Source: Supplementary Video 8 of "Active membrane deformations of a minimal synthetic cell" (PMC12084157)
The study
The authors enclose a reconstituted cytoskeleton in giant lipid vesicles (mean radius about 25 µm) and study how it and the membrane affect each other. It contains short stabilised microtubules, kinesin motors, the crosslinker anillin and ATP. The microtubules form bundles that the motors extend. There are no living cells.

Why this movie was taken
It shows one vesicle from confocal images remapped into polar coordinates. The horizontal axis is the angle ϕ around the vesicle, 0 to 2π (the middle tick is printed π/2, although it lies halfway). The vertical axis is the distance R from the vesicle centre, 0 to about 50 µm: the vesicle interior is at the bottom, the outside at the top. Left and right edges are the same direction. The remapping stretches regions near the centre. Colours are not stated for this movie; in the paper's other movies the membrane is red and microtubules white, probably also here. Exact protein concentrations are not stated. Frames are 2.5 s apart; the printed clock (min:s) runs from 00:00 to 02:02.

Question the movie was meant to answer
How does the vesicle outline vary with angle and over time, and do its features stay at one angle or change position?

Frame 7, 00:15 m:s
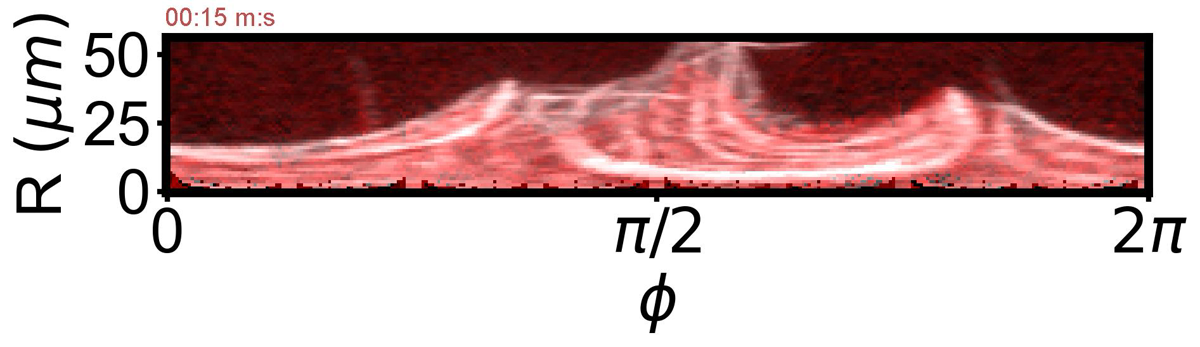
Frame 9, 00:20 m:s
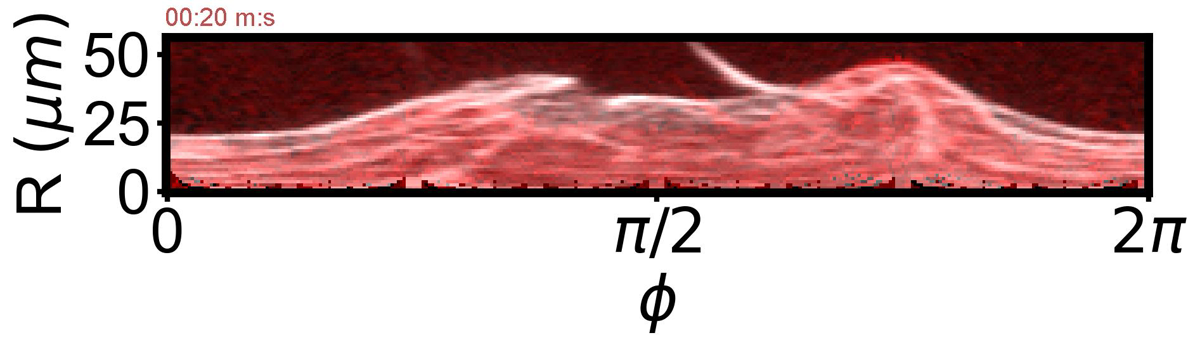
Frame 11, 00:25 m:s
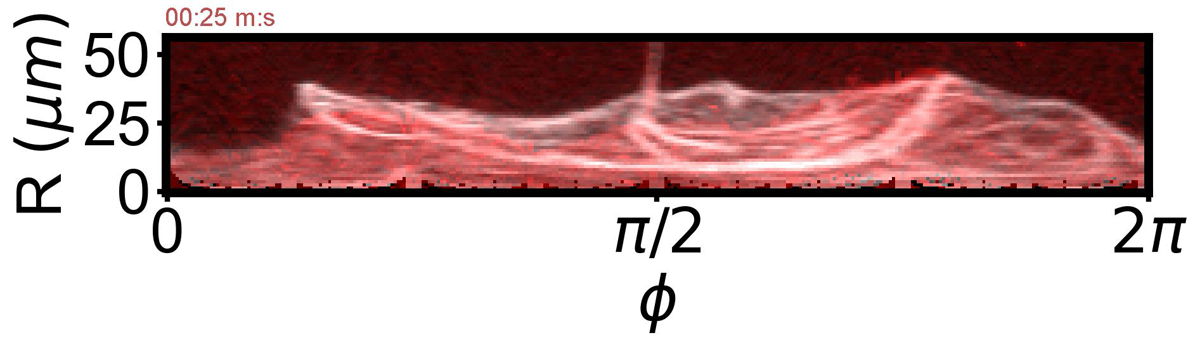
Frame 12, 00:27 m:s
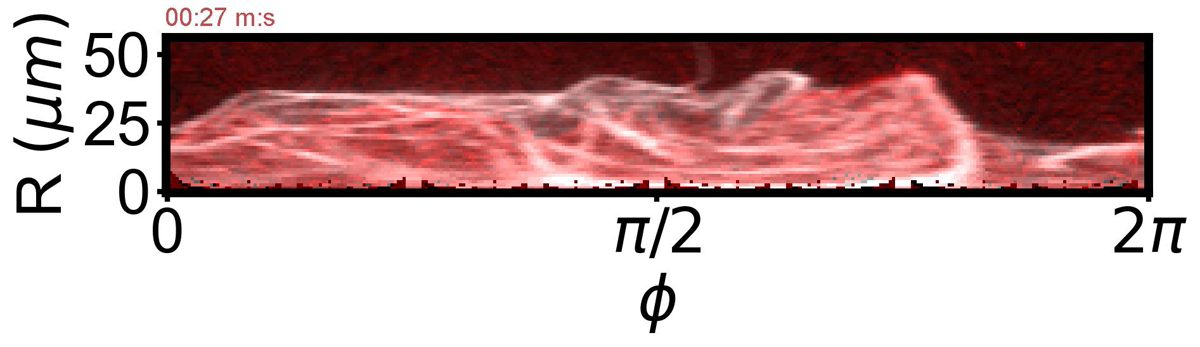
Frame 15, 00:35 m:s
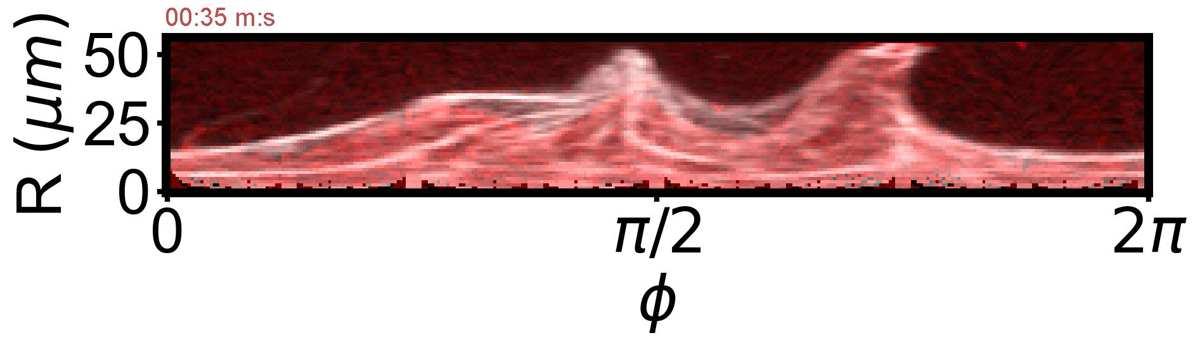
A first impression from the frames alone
Thin tubes repeatedly appear as what is left of a collapsing or departing lobe, rather than growing from smooth membrane. Frames show: at least five times a broad lobe comes first and a narrow process then remains where its tip had been. The protrusion loses its base by 00:17-00:20 and leaves a strand. The hooked tip of the 1.5π lobe stays behind as the lobe swings away. The spindle's blunt tip drains into a spike by 00:47. The π cusp thins to a faint process, and the 0.8π lobe leaves a brief thin process. Established knowledge: under tension, a membrane held out by a localised support narrows into a tube. Inference: bundles may raise a wide lobe with many filaments, and most filaments then leave while a few keep the tip out. Tube birth would then be set by loss of filaments from the base rather than by fresh pushing at a point. The notes explain single cases but not the shared route.

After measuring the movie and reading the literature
Vesicle tubes are not just collapsed bulges
In one synthetic-cell vesicle, all 3 of the 3 long tubes that could be tracked gained length partly or wholly because their tip moved outward, although in 2 of the 3 the first stage was a bulge draining away behind the tip, and the paper already pictures both of those two.

Missing first: there is no 3D data, passive control or second vesicle, and the number of corners that never make a tube was not counted. What follows is about one vesicle.

The vesicle holds microtubule bundles that motors lengthen. The first reader proposed that thin tubes are what remains when filaments leave a lobe, not the result of fresh pushing.

The polar movie is Supplementary Video 1 rotated by 180 degrees with every second frame dropped (50 of 50 frames). The events can therefore be followed undistorted and at twice the sampling. The polar view stops near 53 um and so hides tips that move outward.

The order of events is seen in 4 of the 5 named cases: a broad or pointed lobe, then a thin process at its tip. The fifth is a short spike from a sharp corner.

I tracked tip and base relative to the body centre in 7 hand-picked events. Three made tubes longer than 20 um. In all three the tip moved outward by more than 10 um (net 19, 28 and 35 um). In two of the three the base also fell back by more than 10 um (14 and 22 um), and this came first: over the first 10-12.5 s the base retreated 18-22 um while the tip gained only 4-7 um. That part supports the first reader. The third tube grew by tip advance alone. The four shorter events do not decide the matter: the pi cusp is mixed and changes with the chosen start frame, two lean weakly to tip advance and one to base retreat, all within a few um of error. Even in the retreat phases the tip was carried about 13-21 um across the field, so it was not held still.

Microtubule signal behind the tip falls 7-9 fold in all three long tubes, largely in step with width. Per unit width it falls 16-36%, most in the tube whose base did not retreat. Filament loss as the cause of tube birth is therefore untested, as are bundle extension and membrane tension.

The best account is a varying mix of tip advance and base retreat at a pointed tip (about 65%). Remnant formation is a likely first stage for some tubes, not a rule for all.

The paper already pictures the two mixed cases: Fig. 1b, and Fig. 3c with Video 5, which it calls poking, giving transient tubes that retract. The nearest other opened papers have bacteria extruding tubes and simulated filaments turning sheets into tubes. Only the tip/base split in three tubes is left as new. Figs 2 and 5, the SI figure pages and Video 4 were not opened.

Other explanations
(a) Remnant only, tube birth set by filament loss without fresh pushing (first reader). For: birth phase of cases 1 and 3, i.e. 2 of 3 long tubes. Against: J (tip +35, base +6), and the later tip advance of 15 um (case 1) and 21 um (case 3). The filament-loss cause is untested: green signal follows width and falls as much in J. As a rule for all tubes, about 10%; as the way some tubes begin, likely.
(b) Poking by tip advance alone. For: J, 1 of 3 long tubes; case 5 weakly, within error. Against: cases 1 and 3. About 15%.
(c) Separate objects overlapping in projection, or a polar-remap effect. Against: cases 1 and 3 are continuous at 2.5 s sampling in undistorted view. Not excluded for faint spikes near V1 8, 50 and 73, whose origin is unclear. The polar window ends near 53 um and hides tip advance. About 10%.

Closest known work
Nearest, opened: PMC12084157 (the source). Same vesicle, and cases 1 and 3 are already pictured. What is left as new is only the measured split between tip advance and base retreat in 3 tubes.
PMC9407364 (opened, passages): bacteria extrude tubes from deflated vesicles, and a second cell entering a tube elongates it. Same outward active extrusion; different actor.
PMC12709404 (opened, passages): simulated active filaments in vesicles; tubes emerge and retract at nearly equal rates, sheets and tubes interconvert. Differs: simulation, no tip/base split in the passages read.
Abstract or opening only, not opened: PMC4934920 (filament bundling gives membrane tubes), PMC7680900 (fascin-actin bundles in vesicles), PMC11081009 (retraction fibres left by withdrawing cell protrusions).

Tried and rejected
Claim that tubes start at corners as a rule: withdrawn, seeds were hand-picked and corners without tubes were not counted. Claim that case 4 starts by tip advance: withdrawn, it depends on the start frame. Case 5 as a measured contradiction: withdrawn, within error. Videos 1 and 5 as repeats: rejected, same recording. Green-signal loss as evidence of filament departure: rejected. Case 2: field edge, not measured. Automatic detection after V1 45 joined branches wrongly and was not used. Video 3: single plane.

